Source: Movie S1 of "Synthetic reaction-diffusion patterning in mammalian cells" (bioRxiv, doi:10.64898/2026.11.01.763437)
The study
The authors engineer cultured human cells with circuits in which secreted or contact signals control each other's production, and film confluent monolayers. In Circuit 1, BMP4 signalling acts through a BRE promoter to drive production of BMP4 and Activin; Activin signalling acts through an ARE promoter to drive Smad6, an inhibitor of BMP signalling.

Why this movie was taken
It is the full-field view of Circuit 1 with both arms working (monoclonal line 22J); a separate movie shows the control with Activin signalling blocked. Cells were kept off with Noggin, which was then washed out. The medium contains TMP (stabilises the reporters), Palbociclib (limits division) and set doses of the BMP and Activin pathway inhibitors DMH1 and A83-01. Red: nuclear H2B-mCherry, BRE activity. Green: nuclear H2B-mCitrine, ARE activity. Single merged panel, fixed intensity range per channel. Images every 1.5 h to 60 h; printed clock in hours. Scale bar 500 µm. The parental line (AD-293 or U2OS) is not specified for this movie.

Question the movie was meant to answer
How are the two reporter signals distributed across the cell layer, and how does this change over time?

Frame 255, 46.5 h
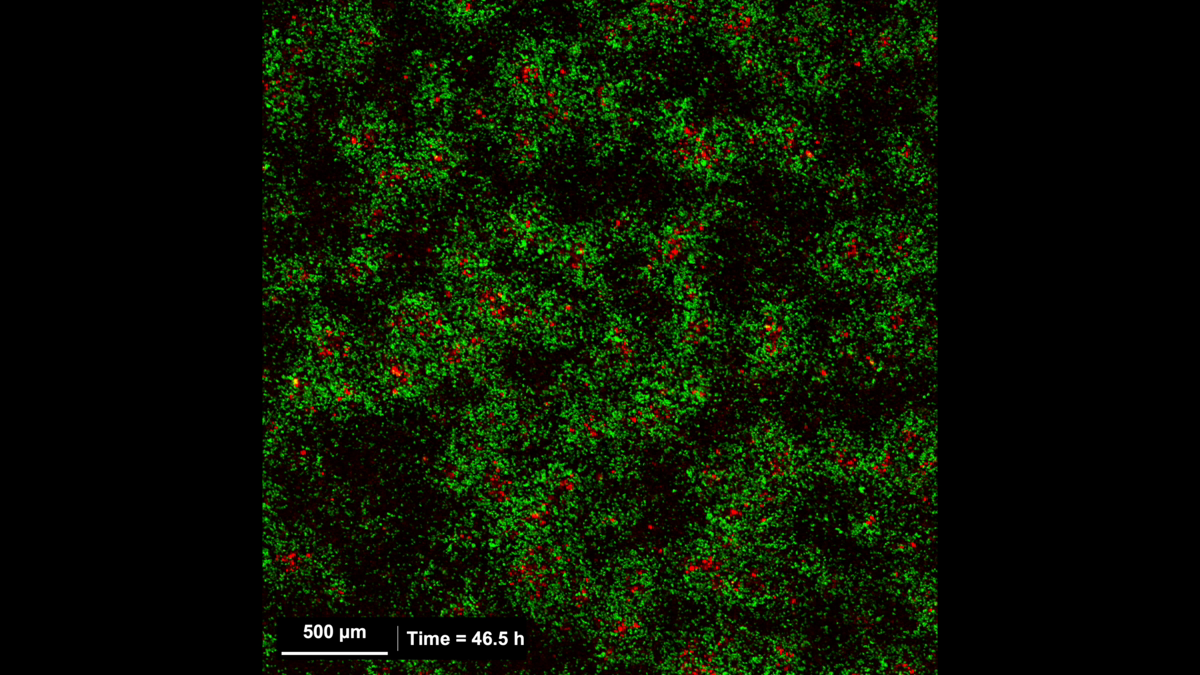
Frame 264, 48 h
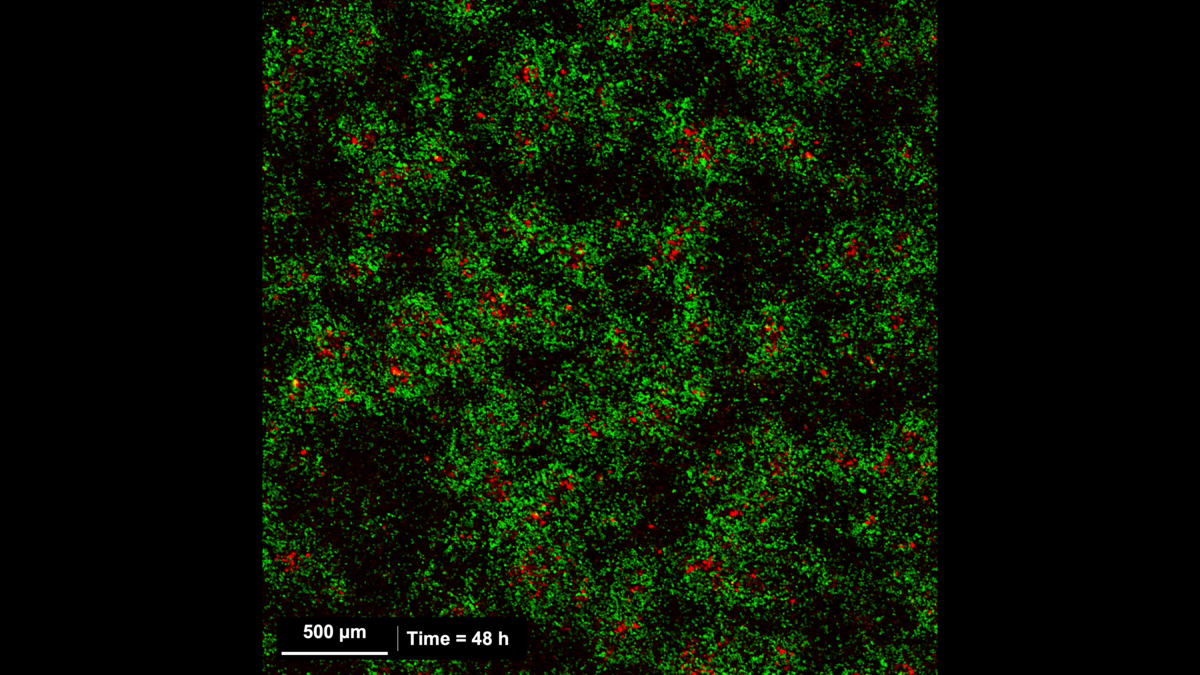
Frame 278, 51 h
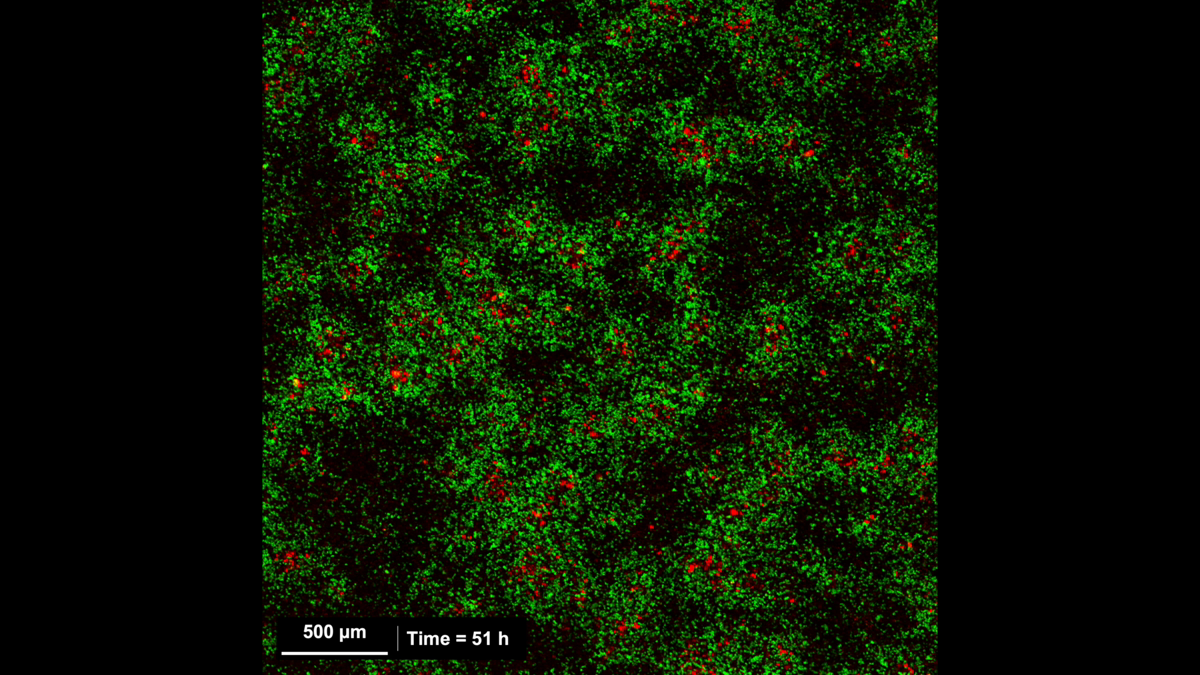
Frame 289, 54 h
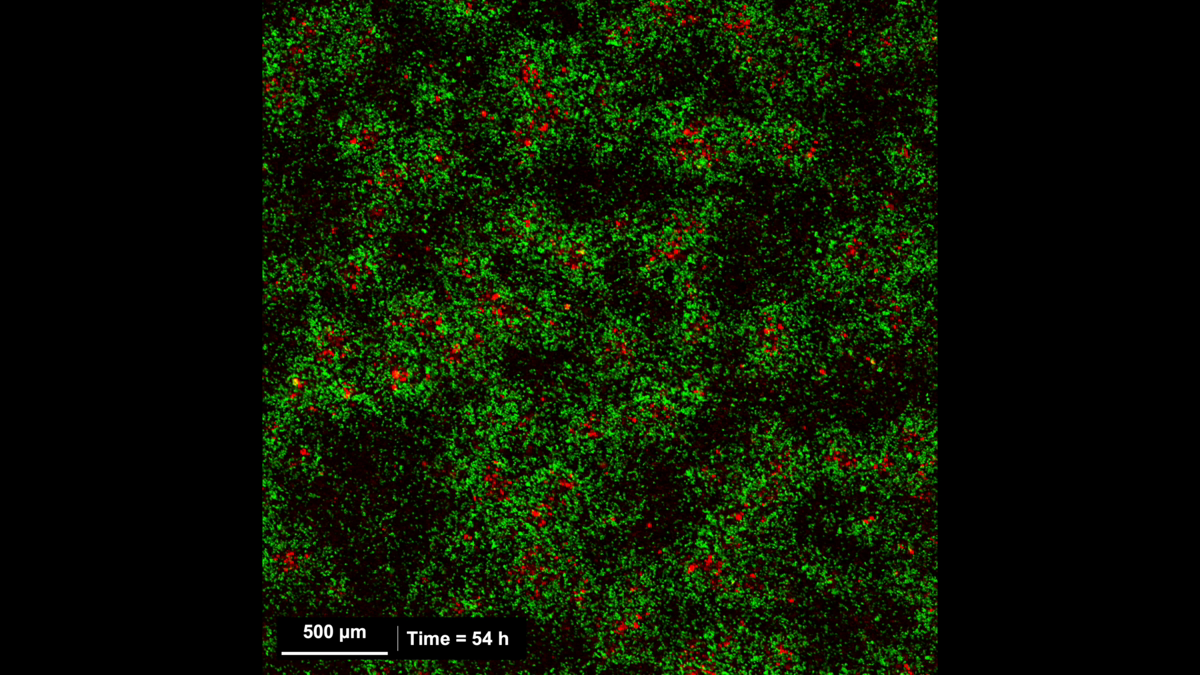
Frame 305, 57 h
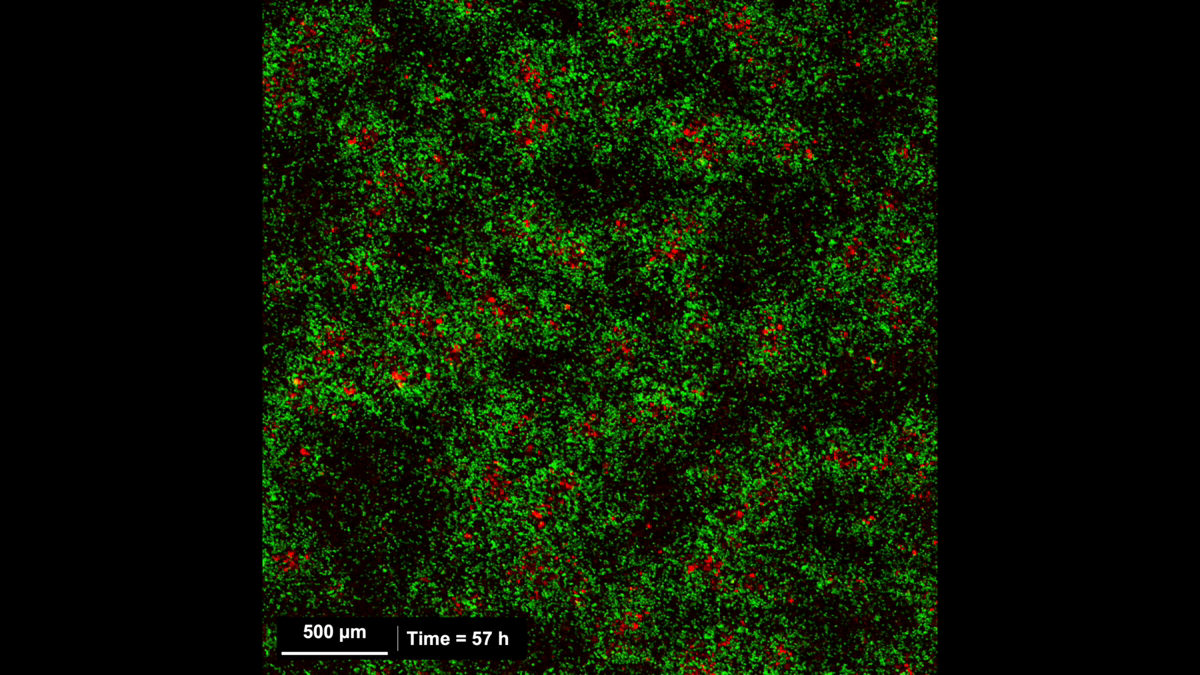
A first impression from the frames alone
A second BRE core is inserted inside an already ARE-active zone at about one core spacing. Seen: after about 45 h BRE nuclei multiply below an old core and the new group nearly matches the old one by 57-58.5 h, without the first core disappearing. Inference: this is not simple refinement of early noise. A new peak may appear where inhibition from the first core drops enough for BMP4 from it to trigger neighbours, resembling peak insertion or splitting in activator-inhibitor models. It is paradoxical because the cells there are ARE-active and presumably contain Smad6, while ARE-poor gaps nearby do not form cores so readily. BMP4 supply may therefore matter more than low inhibitor for founding a core.

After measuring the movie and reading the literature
Late signalling focus lights beside older weak groups
In a sheet of engineered cells a bright patch of BMP activity does appear late, but it fills a short gap beside two weaker groups already a day old, and across the field late patches show no special distance from older ones.

What failed first: the late core is not shown to be an inserted peak, and my own first idea, that the older flanking groups hand over and fade, did not survive. Of 8 cores flanking strong late foci only 1 lost contrast, against 72 of 132 elsewhere. The lower group here stayed flat in raw brightness. The remaining claim rests on one event in one well.

Something real does happen. At a spot I call N, no nucleus was BRE-bright up to 36 h. Raw red then rose from 15 at 42 h to 78 at 60 h, as bright as the upper core, which persisted. Nuclei appear to light in place; drift is too small to matter.

The history differs from the one first described. A lower group with its own ARE halo was present from one bright nucleus at 9-12 h to four or five by 21-30 h, and a third group to the right dates from about 21-24 h. N lit in the gap beside them, about 120 µm from the nearest older detected core, and the result is one elongated domain. The 275 µm distance to the upper core is half the paper's 547 µm spacing.

The field test the reader proposed finds no preferred distance: 2 of 43 late foci lie 200-300 µm from the nearest older core where 4.5 are expected. Late foci are no nearer to older cores than ARE-matched points, and they lie between older cores only slightly more than chance (9 of 43; random 13.5%). The same detector ranks N second among late foci. Losses exceed gains, 59 to 43.

Single nuclei do cluster near older ones: 79% of 544 newly positive nuclei lie within 75 µm of an older BRE nucleus, against 54% of ARE-bright nuclei. That fits short-range recruitment, the likeliest account, but cell density is not visible and BMP4 itself was not imaged, so the cause is inferred. A chance strong-producing cell at N is the main rival.

The apparent paradox is descriptively true: 53% of new BRE nuclei fall in the top quarter of ARE. But BRE-active cells make Activin, so high ARE marks nearby sources, and late foci have no excess ARE once matched for BRE. ARE light does not measure working Smad6.

The paper reports neighbour activation, domain growth and loss and that BMP4 senders promote nearby domains. It does not discuss late foci. The Nodal-Lefty circuit, PMC6303393, shows the same seed-and-relay growth. Movies S3 and S4, same well, show no inserted core; other clones cannot test it. I rate this as ordinary local growth.

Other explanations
(1) Chance late ignition by one or a few strong producer cells at N: about 20%. For: swollen saturated nuclei, low prior BRE, 2 of 8 strong foci far from any core. Against: lies beside two older groups. (2) Activator-inhibitor peak insertion at a preferred distance: about 7%. Against: 2 of 43 late foci at 200-300 µm from the nearest older core, 4.5 expected; 2 coarse foci beyond 300 µm of 19, 0.8 expected, is too few to argue from. (3) Local cell crowding at N: about 4%, untested. (4) Migration: 2%. (5) Splitting of U: 1%; L predates the event. (6) Drift, focus or display artefact: 1%; shifts under 5 µm per step, fixed display range, and Fig. 2A at 60 h shows an elongated domain there. The paradox (cores in ARE-active ground): 53% of new BRE nuclei fall in the top ARE quartile and 6-7% in the lowest, so it is descriptively true, but late foci have no excess ARE once matched for BRE (0.64 vs 0.69 fine, 0.65 vs 0.71 coarse). ARE fluorescence is not functional Smad6.

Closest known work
Nearest opened: PMC6303393 (passages), Nodal-Lefty circuit in HEK293: positive cells activate neighbours, small domains grow and stop, and the authors suggest solitary patterns that depend on initial conditions. Same: seeds, relay, limited growth. Differs: ligands, single luciferase reporter; the passages read mention no late focus. PMC5955598 (opened, a check, passages): noise-driven Turing patterns and new heterocysts in growing Anabaena filaments; differs in organism, growth, dimension. PMC7921672 and PMC4106868 (abstracts only): branching and fusion in models. What is left as new: only that one strong focus can arise at 45-60 h in this circuit. Seven searches found no report of late insertion in a non-growing synthetic mammalian layer; that is a limited search.

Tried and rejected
Preferred spacing: none at two scales. Bridging: older cores within 150 µm 1.26 vs 1.24 for ARE-matched points (p=0.48) and 0.74 vs 0.78 (p=0.68); foci lying between two older cores (angle 120 degrees or more) 9 of 43 against 13.5% at random, 2 of 19 against 4.8%, and of strong low-BRE foci 2 of 8 against 12.4% (1 of them N) and 0 of 1 at coarse scale, where N has only M nearby: slight excess, too few to claim. Handover with fading flankers: rejected. ARE preference: p=0.001 and 0.013 against random points, lost after BRE matching. Fine-scale late foci are nearer older cores than random points (p=0.027) but not at coarse scale (p=0.33). Gained vs lost foci: 43 vs 59 of 140; 19 vs 32 of 89. Positive control: N is the second-highest late peak at both scales. Limits: one well, compressed 8-bit merged display, accumulating reporter, fading measured relative to background, nulls assume independence.

